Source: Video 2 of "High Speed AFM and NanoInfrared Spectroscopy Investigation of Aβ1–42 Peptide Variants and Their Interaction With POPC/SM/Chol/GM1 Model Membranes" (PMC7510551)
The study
The authors compare wild-type Aβ1-42 peptide with two single-mutation variants, L34T and oG37C, asking how aggregation state and secondary structure relate to their interaction with model membranes. No cells are filmed.

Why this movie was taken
The file number and the Figure 5 legend match the experiment with oG37C, a purified variant that stays as a stable oligomer and is highly toxic in yeast. A supported lipid membrane (POPC, sphingomyelin, cholesterol and ganglioside GM1) lies on mica in buffer at room temperature. Peptide is injected into the fluid cell during imaging (final concentration about 1.5 µM). This is a single-panel, label-free height image: brighter means higher, so membrane stands above the mica, and defects already in the membrane look dark. Streaks can come from line scanning or from the injection. The printed clock runs from 1 to 220 s; when injection falls on this clock is not certain. No scale bar is visible in the first and last frames.

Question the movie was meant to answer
Does adding oG37C oligomers affect the membrane, and if so where, how and how fast?

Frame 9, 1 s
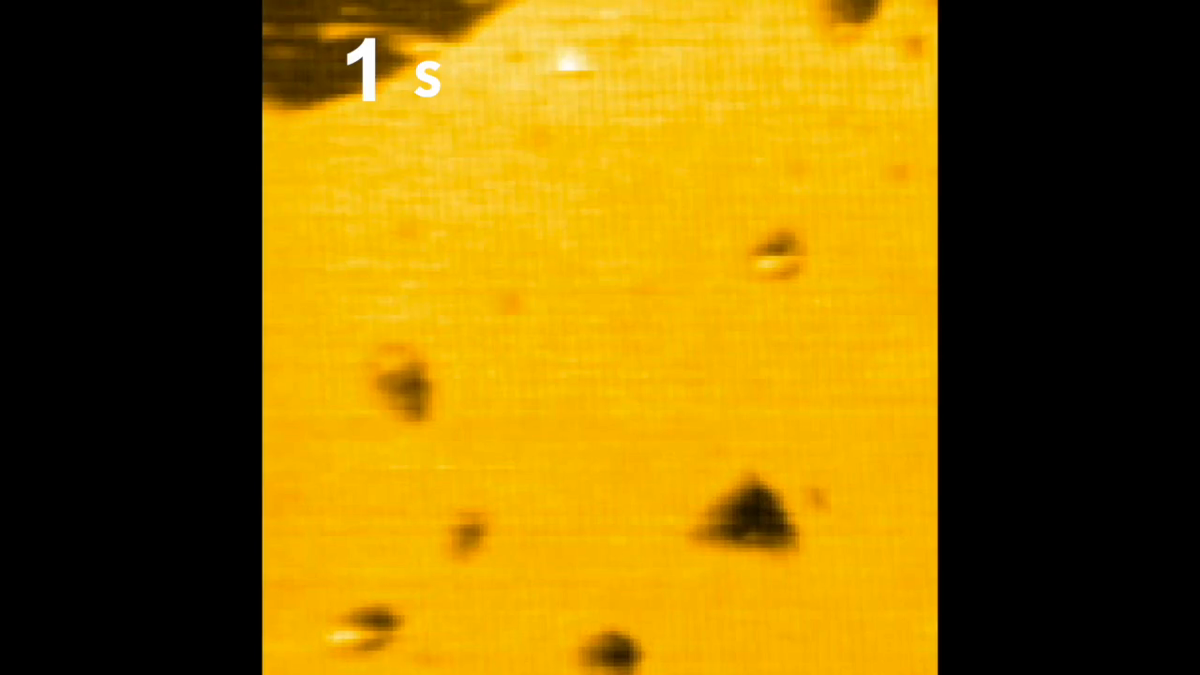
The system is an artificial neuron-like membrane: a lipid bilayer resting on mica, with no cells, in which POPC supplies fluid lipid, sphingomyelin and cholesterol pack into tighter order, and GM1 displays sugar headgroups that, in other work, bind Aβ. Such a bilayer holds together because its lipids hide their tails from water. Any free edge exposes a strained, loosely packed rim, so small holes tend to stay put or reseal unless something stabilises the rim or removes lipid. The experiment asks whether oG37C oligomers bind this sheet, pierce it, or strip it away, and whether they start at existing edges or in intact membrane.

At 1 s the bilayer is largely continuous but already flawed. A large gap lies at one corner, and several isolated holes, including a sharp triangular one, probably reach the mica. Fainter, shallow dips may be thinner patches or defects too narrow for the tip to reach their floor. No clear height step separates ordered from fluid lipid. Raised material sits beside two holes and as one isolated particle; it could be lipid debris, vesicles or peptide, and height alone cannot tell. Since injection time is uncertain, these defects are the baseline, not evidence of peptide damage.

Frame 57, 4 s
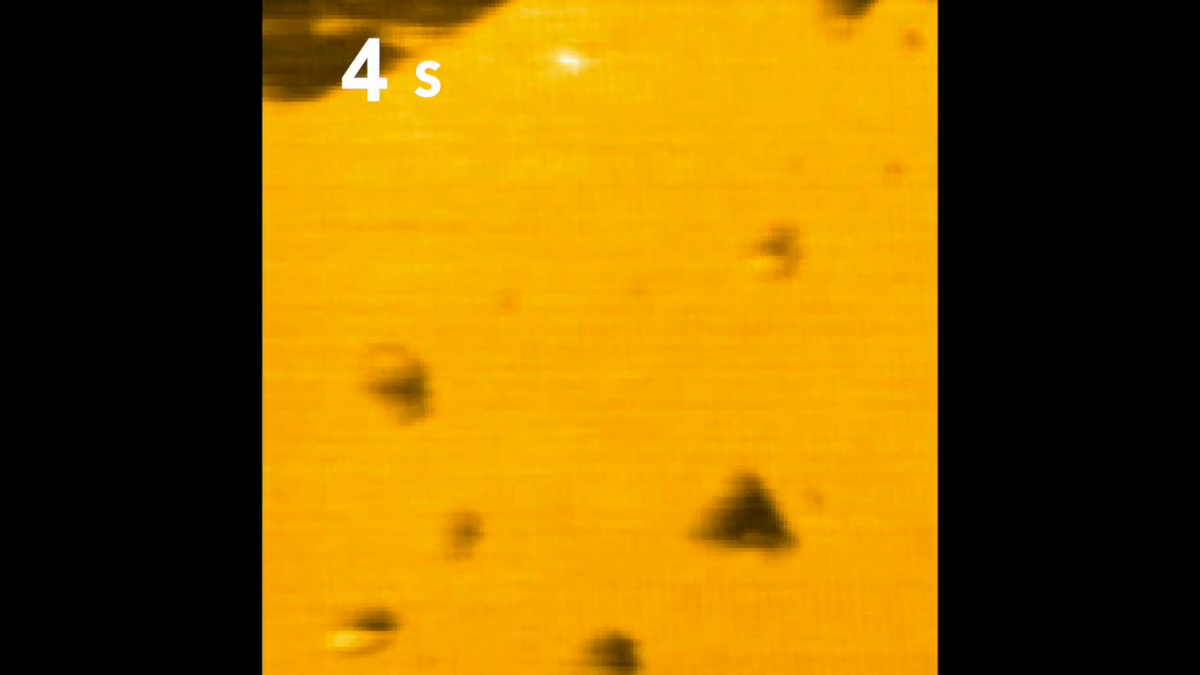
The bilayer is holding steady: over these three seconds no hole opens, widens or reseals, and the edge of the large gap neither retreats nor advances measurably. The triangular hole keeps its area and its pointed corners, although line tension in a freely flowing membrane would tend to round them. Its rim is therefore probably pinned by adhesion to the mica or stiffened by packed sphingomyelin and cholesterol.

Several of the shallow dips recur at the same sites, so they are likely real weak spots in the sheet, though their depth varies too little to follow. The isolated particle stays put under the scanning tip, which suggests it is attached rather than drifting past. The raised material inside the small hole above the triangle is looser: it is cut off sharply along one scan line at 1 s and differs in form in each later scan, so it is probably a flap or aggregate that the tip moves.

The membrane near the gap looks briefly higher around 2 s, then returns to its earlier level; this diffuse, reversible shift fits height-baseline drift better than a bound peptide layer. Nothing yet shows oG37C acting.

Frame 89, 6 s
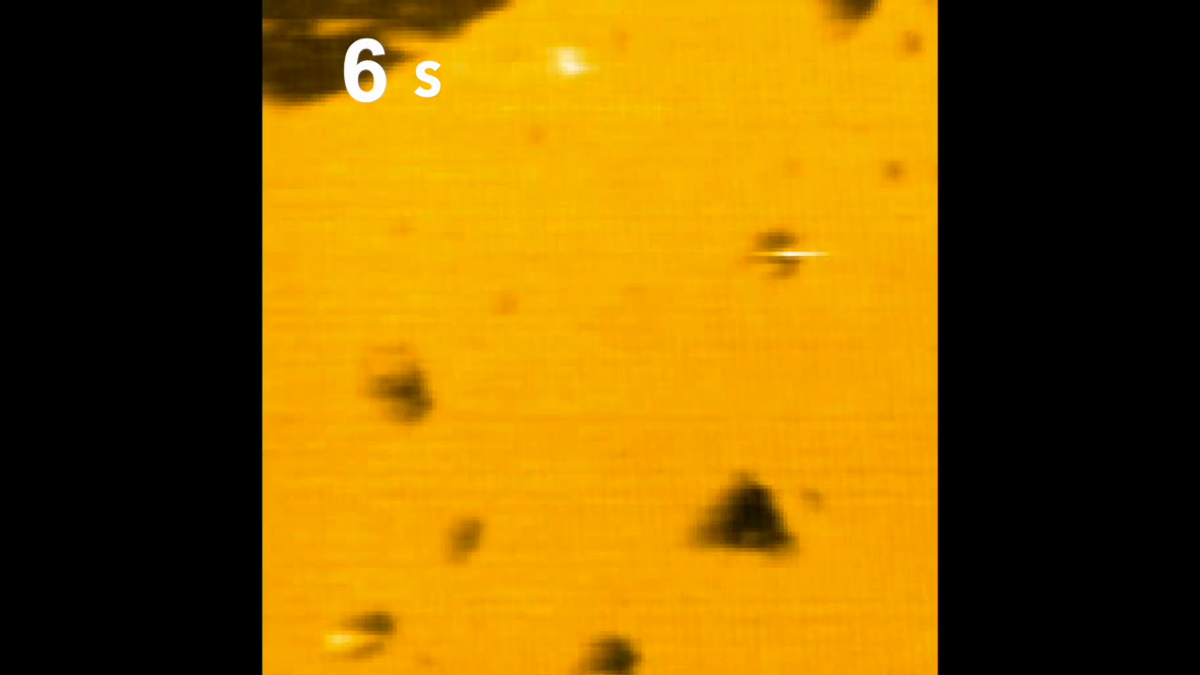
The bilayer keeps its overall layout: the triangular hole and the large gap hold their outlines, so lipid is not being lost from these edges at a measurable rate.

The livelier spot is still the small hole above the triangle. Its raised material keeps changing form between scans, and at 5 s and again at 6 s a narrow, tall streak crosses its rim and then its middle. A streak confined to a scan line or two suggests something loosely held that the tip catches, perhaps a lipid flap, a vesicle remnant or an aggregate caught at the exposed edge. Arriving oG37C cannot be excluded, but height does not identify it.

Several shallow dips are clearer, and a few faint ones appear in previously smooth membrane. The triangle's floor also reads deeper, so sharper tip tracking may be revealing existing weak spots; new pores would need to persist and grow.

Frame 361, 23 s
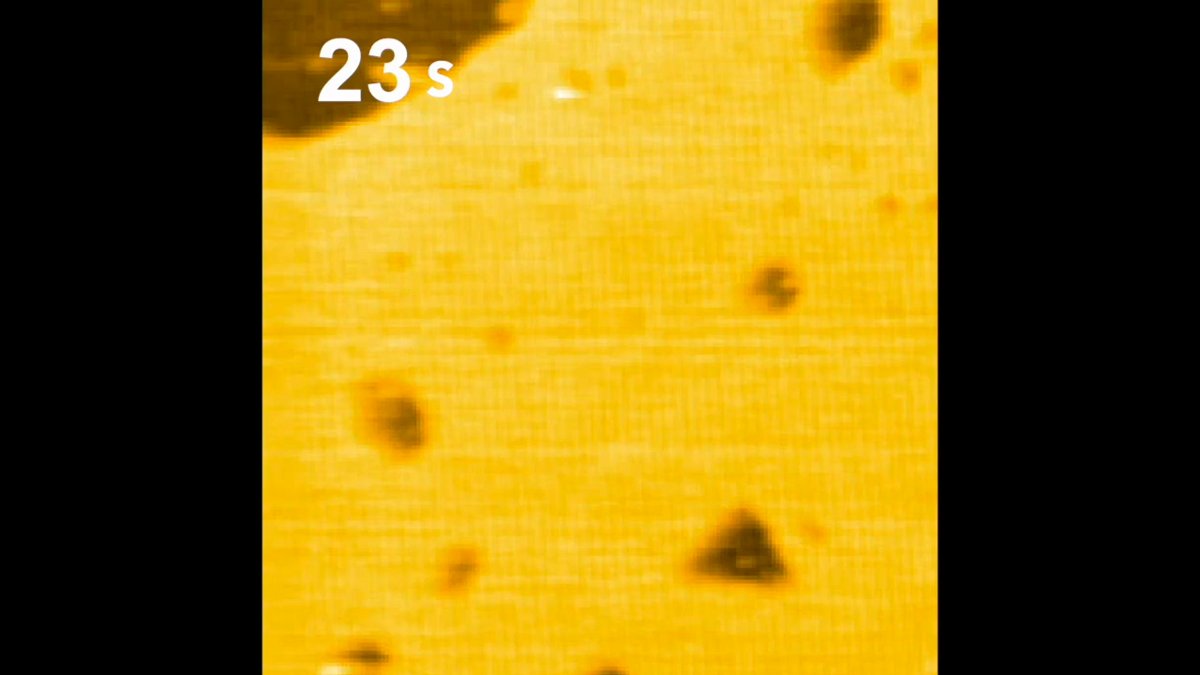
The bilayer still keeps its main edges. The triangular hole holds its corners and its area to within about 10%, and the whole pattern creeps together by about 5% of the field, so the corner gap and the hole in the opposite upper corner look bigger only because drift brings more of them into view. The membrane and the mica floor rise in brightness together, with passing bands at 12-13 and 16 s, which argues for a baseline shift rather than a peptide coat.

Loose material clears from the small hole. Its streak is gone by 7 s along with much of the raised material, and its open area more than doubles between about 4 and 10 s, then holds nearly steady to 22 s. The outline barely moves, so the hole is being emptied rather than widened, probably with help from the tip. In the mid-left hole, a patch at near-membrane height becomes a shallow shelf by about 15-17 s beside the deep part, again within an almost unchanged outline.

Shallow dips around the isolated particle persist from about 11 s, some at sites already faintly marked earlier. They stay small and keep their places, so they look like standing weak spots, and oG37C attack remains unproven.

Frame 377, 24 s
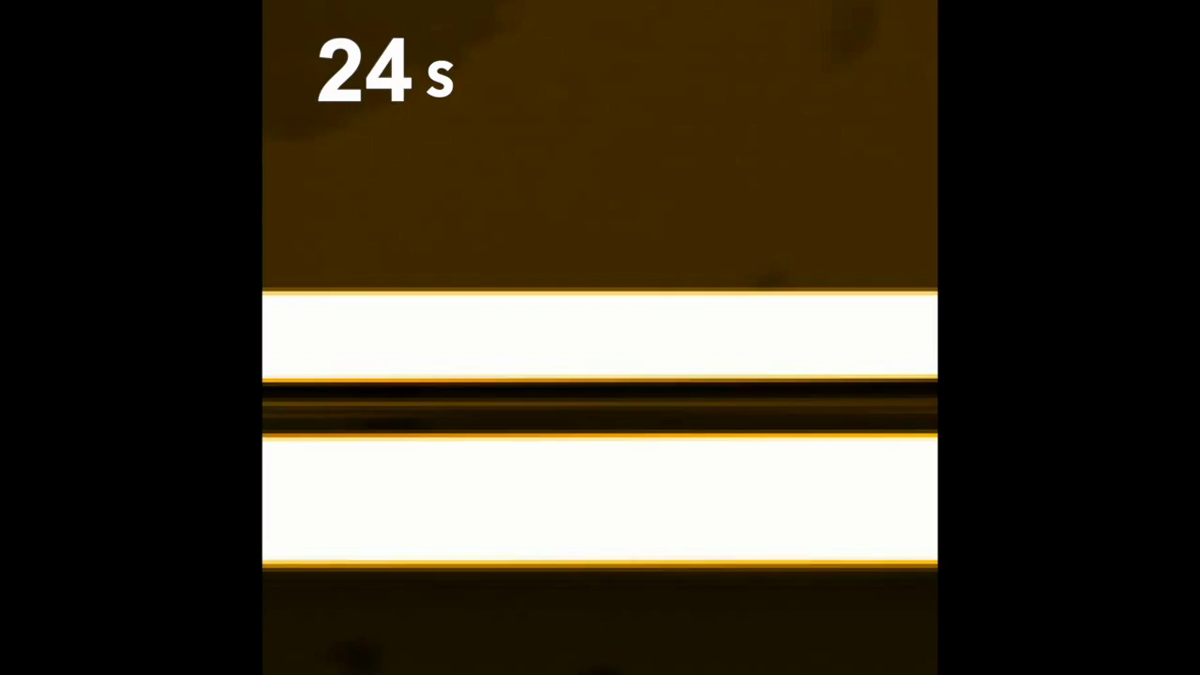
The bilayer was probably jolted from outside here, most likely by injection of oG37C into the fluid cell, and shows no sign of breaking. Two bands of extreme apparent height span the full width with straight edges along the scan lines, each lasting only part of one scan. Peptide binding or lipid rupture would not follow scan lines, so this reads as the cantilever or liquid being disturbed, and the dark remainder as the height range being stretched.

Where the surface can still be read, the membrane matches 23 s: the corner gap, the hole in the opposite upper corner, the top of the small hole, a trace of the mid-left hole and the defects at the lower edge remain in place. The triangle is hidden, so its state is unknown.

If this is the injection, the shelf, loose rim material and shallow dips seen earlier arose without peptide, making them ordinary bilayer instability, and oG37C has only now begun mixing and diffusing toward the GM1-bearing surface.

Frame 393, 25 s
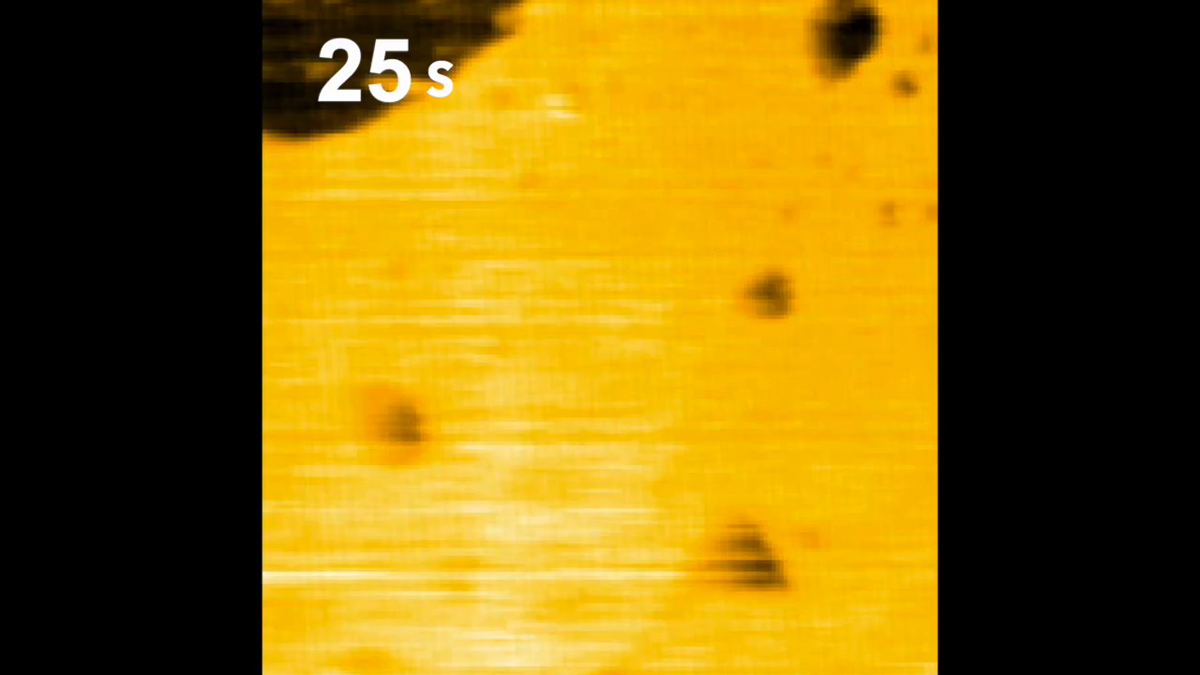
The bilayer has come through the jolt intact. The corner gap, the upper-corner hole, the small hole and the triangle all reappear in place with about the same outlines, and the mid-left hole keeps its shallow shelf. The disturbance therefore neither tore the sheet nor peeled it from the mica, which suggests that adhesion to the support holds the lipid against a brief mechanical shock.

The membrane between the mid-left hole and the triangle now reads higher, but in streaks that follow the scan lines and fade out gradually. The triangle's left side is smeared the same way, so the tip is probably still tracking poorly while the liquid settles. Loosely bound oG37C dragged by the tip could also streak, but no discrete new particles have settled on the surface. If injection caused the jolt, oligomers may still be mixing toward GM1; binding should leave height that persists, and damage should leave dips that grow.

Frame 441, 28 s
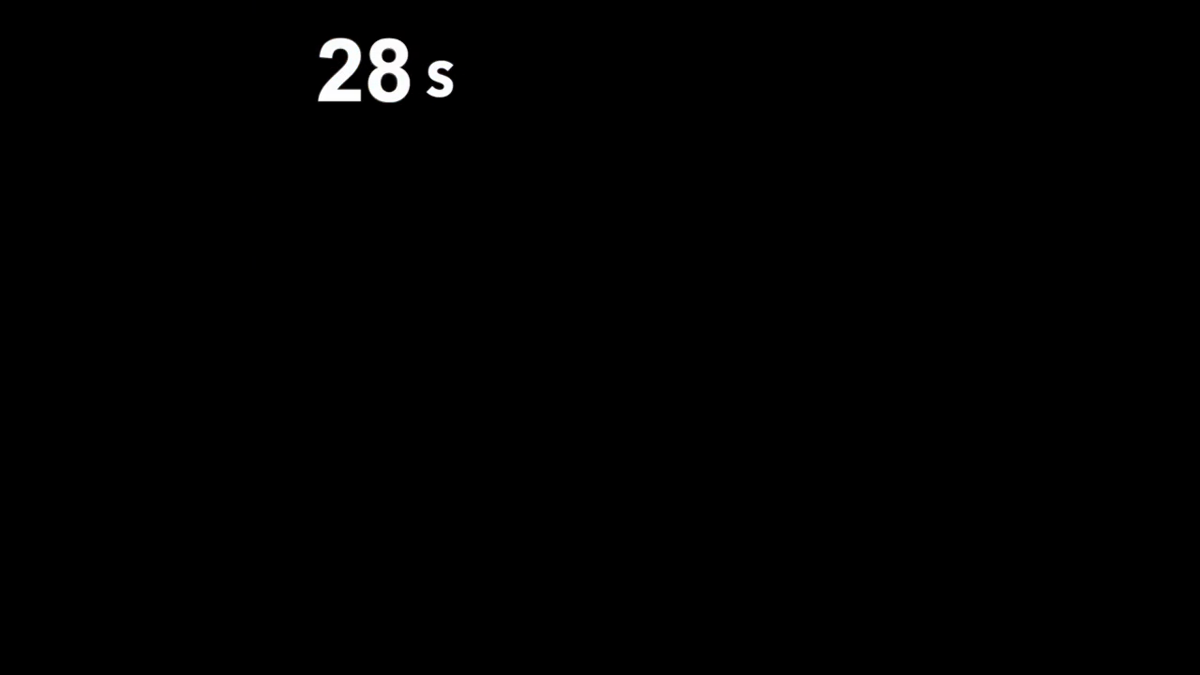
The bilayer recovers fully from the first jolt, then a larger disturbance ends the readable record. At 26 s the streaky raised area has gone, so it was poor tip tracking while the liquid settled and not a bound oG37C layer. The triangle has its sharp corners back, and the mid-left hole keeps its outline but now reads deep across most of its width, so its shelf may have been lost or is simply better tracked. The oblong hole between them has been present since the first scan; it was only masked at 25 s.

At about 27 s the height signal saturates along a straight scan-line boundary across the whole membrane, while the corner gap and upper-corner hole are still faintly traceable above it. The tip probably lost the surface. This is at least as good a candidate for injection as the 24 s jolt, which may have been preparation. The blank at 28 s, whether an edit or a lost signal, says nothing about the lipid; the 26 s scan is now the best baseline.

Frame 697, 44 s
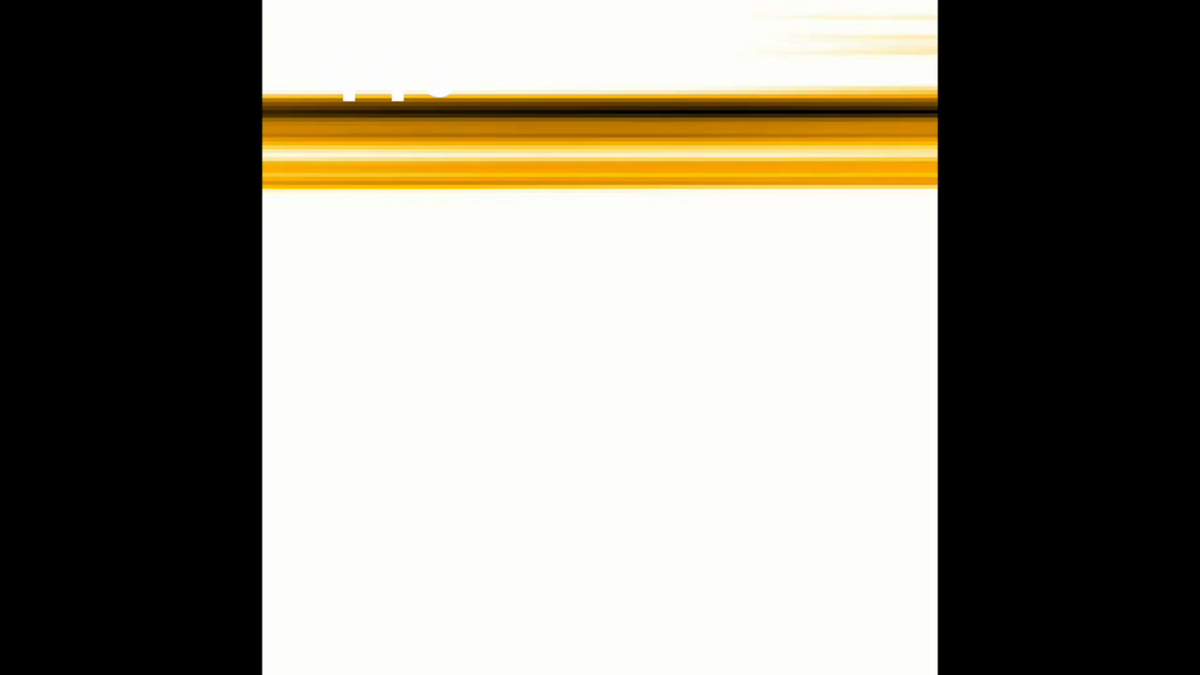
The membrane cannot be followed through this interval, so whether it stays intact or begins to break is unknown. The record is blank at least until 41 s while the clock keeps running. At 44 s the height signal returns mostly saturated, crossed by straight, full-width bands with no hole, rim or particle in them. Lipid or bound oG37C would not produce such bands, so the tip is probably still failing to track the surface.

A disturbance this long makes injection between about 27 and 44 s more likely than at the 24 s jolt, though no frame proves it. If so, oligomers have been mixing unseen. Diffusion alone would carry a small oligomer only tens of micrometres in this time, so stirring by the injected liquid would largely set when peptide reaches GM1. Any damage in the next readable scan could therefore have begun during this gap, and mechanical shock would remain a rival cause.

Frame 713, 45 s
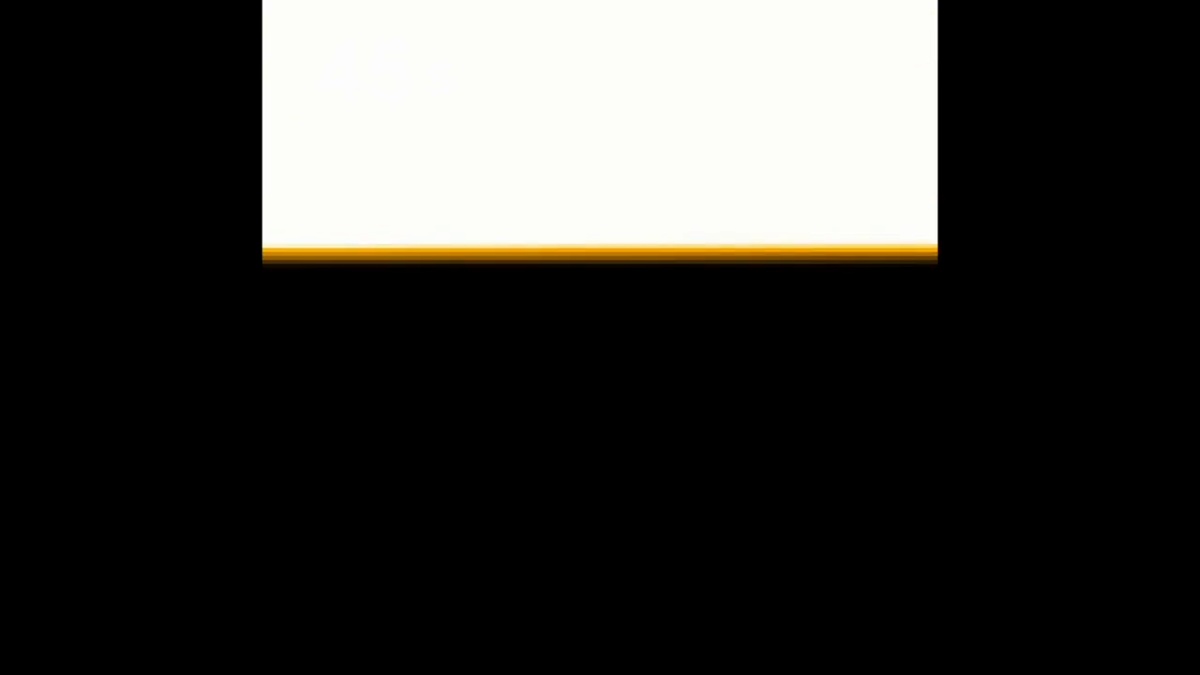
The bilayer remains unreadable, so this second shows neither damage nor survival. The height signal passes from its upper limit to its lower limit within a few scan lines, along a straight boundary across the full width, with no hole, rim or particle on either side.

The dark part should not be read as membrane stripped down to the mica. Lipid loss would leave an irregular edge that follows existing defects, and remaining patches would stand a few nanometres above the support. A uniform swing this abrupt more likely comes from the tip being repositioned, or from the cantilever still settling after the liquid was disturbed.

If oG37C was injected during the blank period, oligomers may already be meeting GM1 and exposed lipid edges, but nothing here shows it. The next readable scan should be compared with 26 s, checking first that it covers the same patch, because repositioning could have moved the field.

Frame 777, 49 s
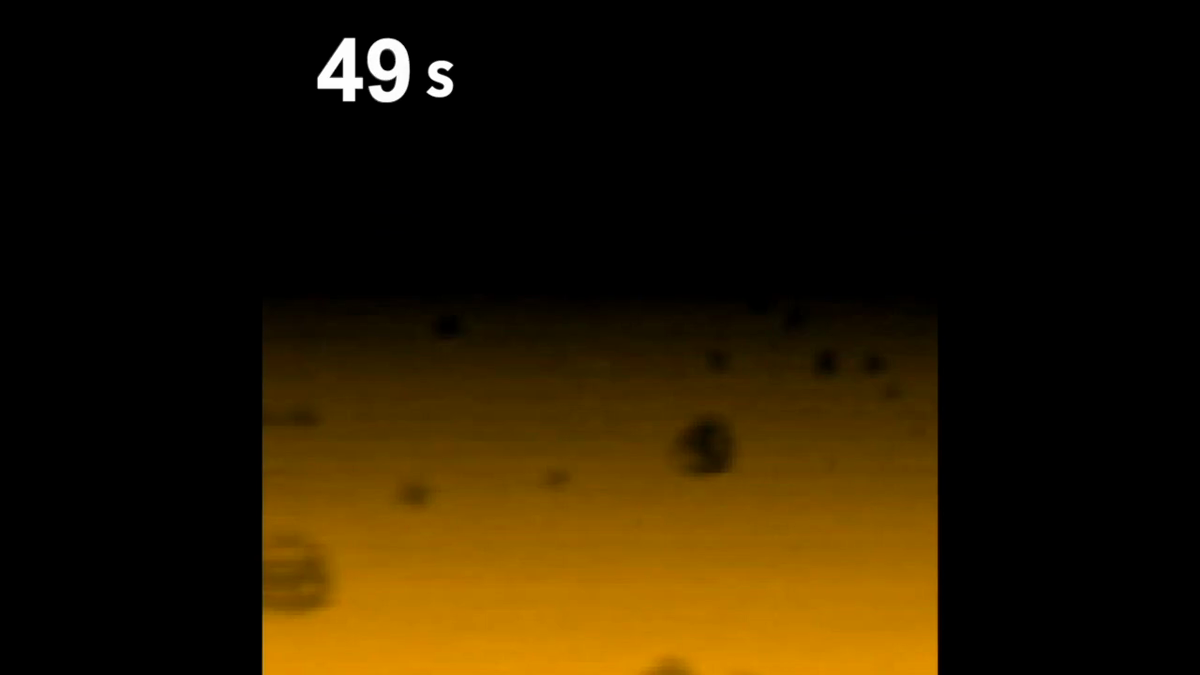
The bilayer has survived the long disturbance as a broad, continuous sheet, and it is the same patch as before. After several seconds without signal, height climbs smoothly along the scan direction while holes stand out even where the membrane still reads low. This ramp is the tip settling back onto the surface, and it supports the view that the dark signal at 45 s was not lipid stripped to the mica.

The hole pattern matches the earlier one once it is moved by about a quarter of the field. The hole near the middle is the small one that lay above the triangle, the hole at the sheet's edge is the former mid-left hole, a dark tip entering at the lower edge is the triangle's apex, and several small dips recur between them. The corner gap must lie in the half of the scan still hidden. Lipid therefore stayed attached to the mica through the disturbance, and the openings seen here were already present before it.

The uneven height inside the two larger holes could be residual lipid, bound material or poor tracking. If oG37C was injected during the gap, it has not produced a gross rupture in this part of the sheet, and growth of these known rims is now the test.

